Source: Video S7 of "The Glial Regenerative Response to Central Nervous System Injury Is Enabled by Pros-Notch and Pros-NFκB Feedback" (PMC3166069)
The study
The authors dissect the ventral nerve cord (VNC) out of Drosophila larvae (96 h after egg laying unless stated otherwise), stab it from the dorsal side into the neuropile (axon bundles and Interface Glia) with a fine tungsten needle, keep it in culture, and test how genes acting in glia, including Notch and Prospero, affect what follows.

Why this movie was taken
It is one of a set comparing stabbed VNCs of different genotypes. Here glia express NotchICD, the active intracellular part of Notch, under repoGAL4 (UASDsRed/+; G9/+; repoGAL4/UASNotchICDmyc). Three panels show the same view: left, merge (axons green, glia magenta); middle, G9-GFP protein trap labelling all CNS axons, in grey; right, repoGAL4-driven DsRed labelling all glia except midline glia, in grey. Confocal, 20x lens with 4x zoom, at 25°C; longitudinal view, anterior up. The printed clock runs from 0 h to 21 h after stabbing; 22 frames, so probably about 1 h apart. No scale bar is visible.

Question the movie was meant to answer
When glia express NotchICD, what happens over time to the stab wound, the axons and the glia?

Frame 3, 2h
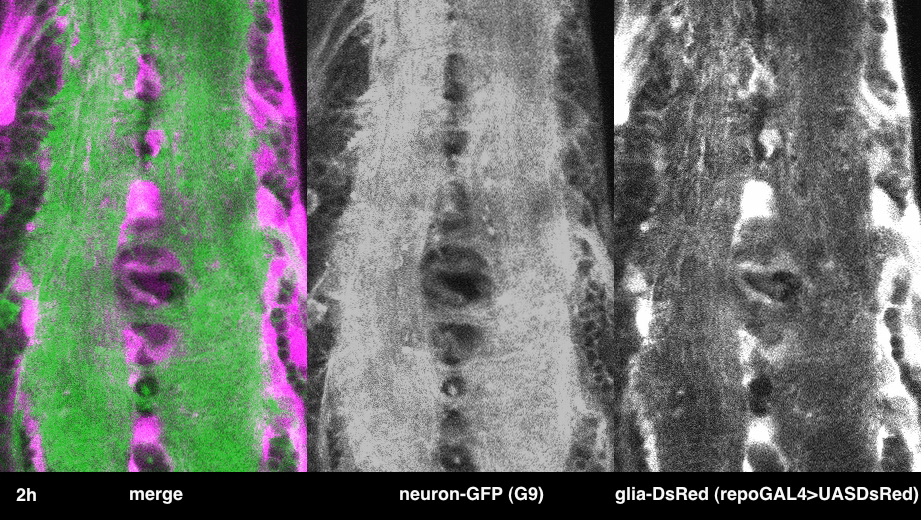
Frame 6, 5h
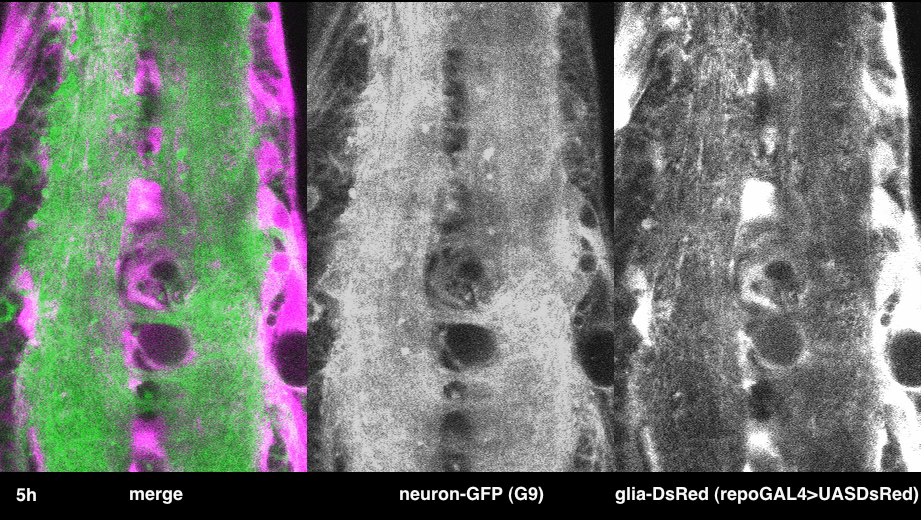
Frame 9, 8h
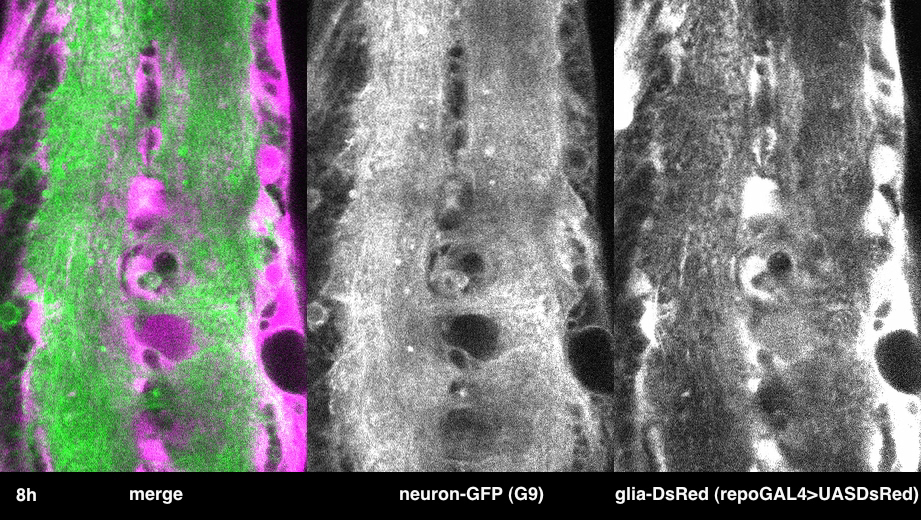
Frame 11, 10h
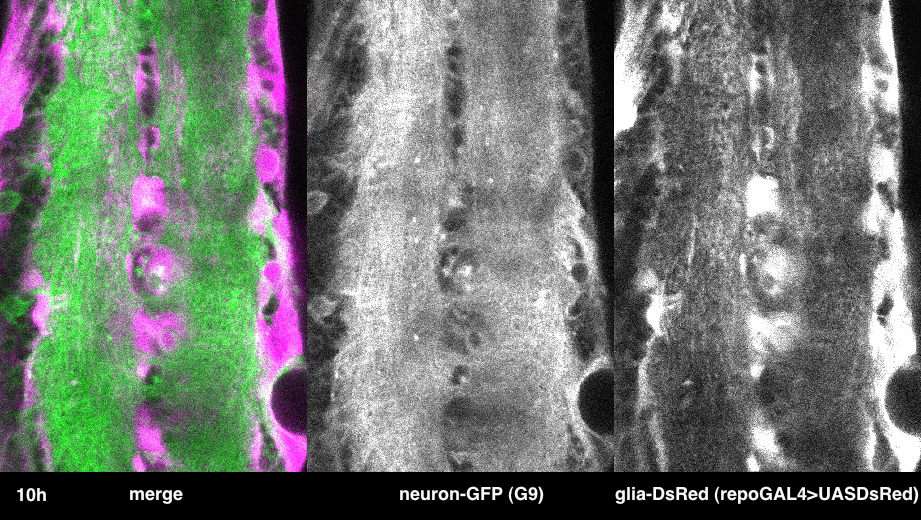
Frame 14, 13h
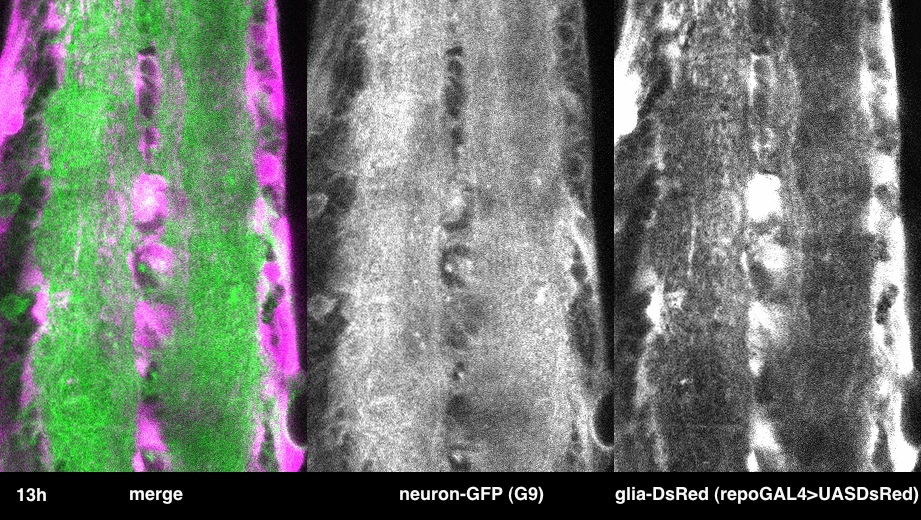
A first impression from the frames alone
Two separate midline spaces close within about the same two hours, drawing posterior midline tissue forward. Seen: after hours of slow change, the vacuole collapses between 8 and 9 h, and the round glia-free hole in the original wound narrows to a slit at 9 h and is gone at 10 h. The midline posterior to them moves toward the wound while the glial block anterior to it stays put. Inference: the two spaces may be linked by fluid or mechanically, so that drainage or contraction at one closes the other. Closure would then include a discrete mechanical event as well as gradual glial filling.

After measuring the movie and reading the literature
Cavity beside a nerve-cord wound collapses within hours
In one stabbed fly nerve cord whose glia carry active Notch, a cavity behind the wound shrinks abruptly eight to nine hours after injury as nearby tissue moves inwards, while the wound itself, which had been closing since about four hours, loses its last gap.

This rests on one cord and one event. The test that the proposed link needs, imaging every few minutes in 3D with force or dye, cannot be done on this movie, and none of three testable other movies repeats the event.

A stab wound in this nerve cord sits on the midline and a second cavity swells just behind it. The first reader said both close in about the same two hours and draw posterior midline tissue forward.

The rear cavity does collapse abruptly. Its dark area fell 90% between 8 and 9 h, or 53% with a looser threshold that counts a remaining shadow. The posterior cord moved about 12 px forward by 10 h while the glia in front of the wound moved 2 px, and inward strain was greater than in the other 20 intervals. Strain was strongest between the two cavities and over the rear one. Rings of tracked tissue lost 1964-2382 px, close to the 2420-2450 px of dark area lost, and far more than control rings. This argues against a mere focus shift, although some landmarks match weakly.

The wound was not waiting. About 83% of its 3 h dark area was gone by 8 h, and only its last glia-free hole vanished at 8-10 h. Evidence that the collapse helped is mixed. Wound width narrowed most at 8-9 h, but wound length shortened steadily over 7-11 h, and wound rings peak at 8-9 or 9-10 h depending on radius. Coincidence is about as likely as help. A free fluid connection is disfavoured, because the spaces changed in opposite directions earlier and DsRed rose in one while falling in the other.

Before the collapse the cavity turned evenly DsRed-positive, 86 to 152, with no rim-to-centre gradient at 8 h. That fits the paper's account that glia enter or cover holes that then heal. Glia above or below the plane would look similar.

The paper reports the outcome: Fig 10E shows this cord with arrows on both spaces at 8 and 13 h, and Fig 10H gives a smooth pooled decline. Figs 1, 2, 3, 9 and S1 add glial lining of vacuoles and smaller NotchICD wounds, but no kinetics. Tissue contraction towards a brain wound is known in zebrafish. What is left is the sudden loss of one cavity with measured tissue inflow. Its cause, and any effect on the wound, are untested.

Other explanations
Rivals 1 to 3 explain the coincidence; 4 and 5 concern cause and can coexist with others.
1. Independent closures that coincide (about 45%). For: wound closing began while the vacuole grew; wound length shortens steadily over 7-11 h; 0 of 3 other movies pair closures. Against: wound width and two of three wound rings change most at 8-9 h. One event cannot separate this from mechanical help.
2. Shared drainage through an open connection (about 7%). Against: opposite area trends at 3-7 h, and DsRed rose in the vacuole (86 to 152) while falling in the wound hole (115 to 79). Earlier transfer from wound to vacuole is not excluded.
3. Focus or plane shift (about 10%). For: shadow remains at 9 h (75% threshold) and single landmarks score as low as 0.58. Against: distinct landmarks score 0.89-0.93, the anterior cord holds, and tissue inflow matches lost area.
4. Active glial contraction at the rim. For: glia line both spaces and the field converges there. Against: nothing decisive; no myosin marker or perturbation, and passive collapse looks the same. Untested.
5. Cord bending or handling (about 8%). For: the lateral cavity moves too (lower edge row 386 at 8 h, 422 at 10 h) and nearby rings widen by 500 px. Against: anterior cord is still and strain is local.

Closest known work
Nearest: PMC11487088 (opened by passages). Zebrafish brain stab wounds close by tissue contraction, with trajectories converging near the injury; attributed to microglia, over about a day. Left as new here: an abrupt cavity loss next to a fly nerve-cord wound with measured inflow, in one cord; the biological principle is not new.
PMC3166069 (source, opened): same cord and outcome; glial filling precedes healing of holes; no single-cavity kinetics or tissue tracking.
PMC5004445 (opened by passages): crushed larval cord, holes invariably filled by glia, wound expands then shrinks; no mechanics in passages read.
PMC6419527 (opened by passages): review; lesion expands then shrinks, glia dissolve vacuoles.
PMC3168872 (opened): news summary; wounds shrink.
PMC8445475 (abstract only): hydraulic exchange between cavities in early embryos; different tissue.

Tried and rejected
Global drift: whole-frame shifts at most 1.0 px at 8-10 h. Splice or repeat: frame differences near 27, no jump. Tissue-wide contraction: ring loss plateaus with radius. Sideways bleed of rim DsRed: rejected for 8 h, since lumen DsRed is even with depth; vertical bleed not rejected. S2 15-16 h as a repeat: view changes, dark area does not fall. Lateral cavity as a third collapse: clipped by the frame edge, not testable. A check tracks are clipped at 14 px, so a check is used. My first statement that landmarks score 0.91-0.93 was too strong; the range is 0.58-0.93. My first statement that wound narrowing clearly peaks in the collapse hour is narrowed to width and two of three ring sizes.

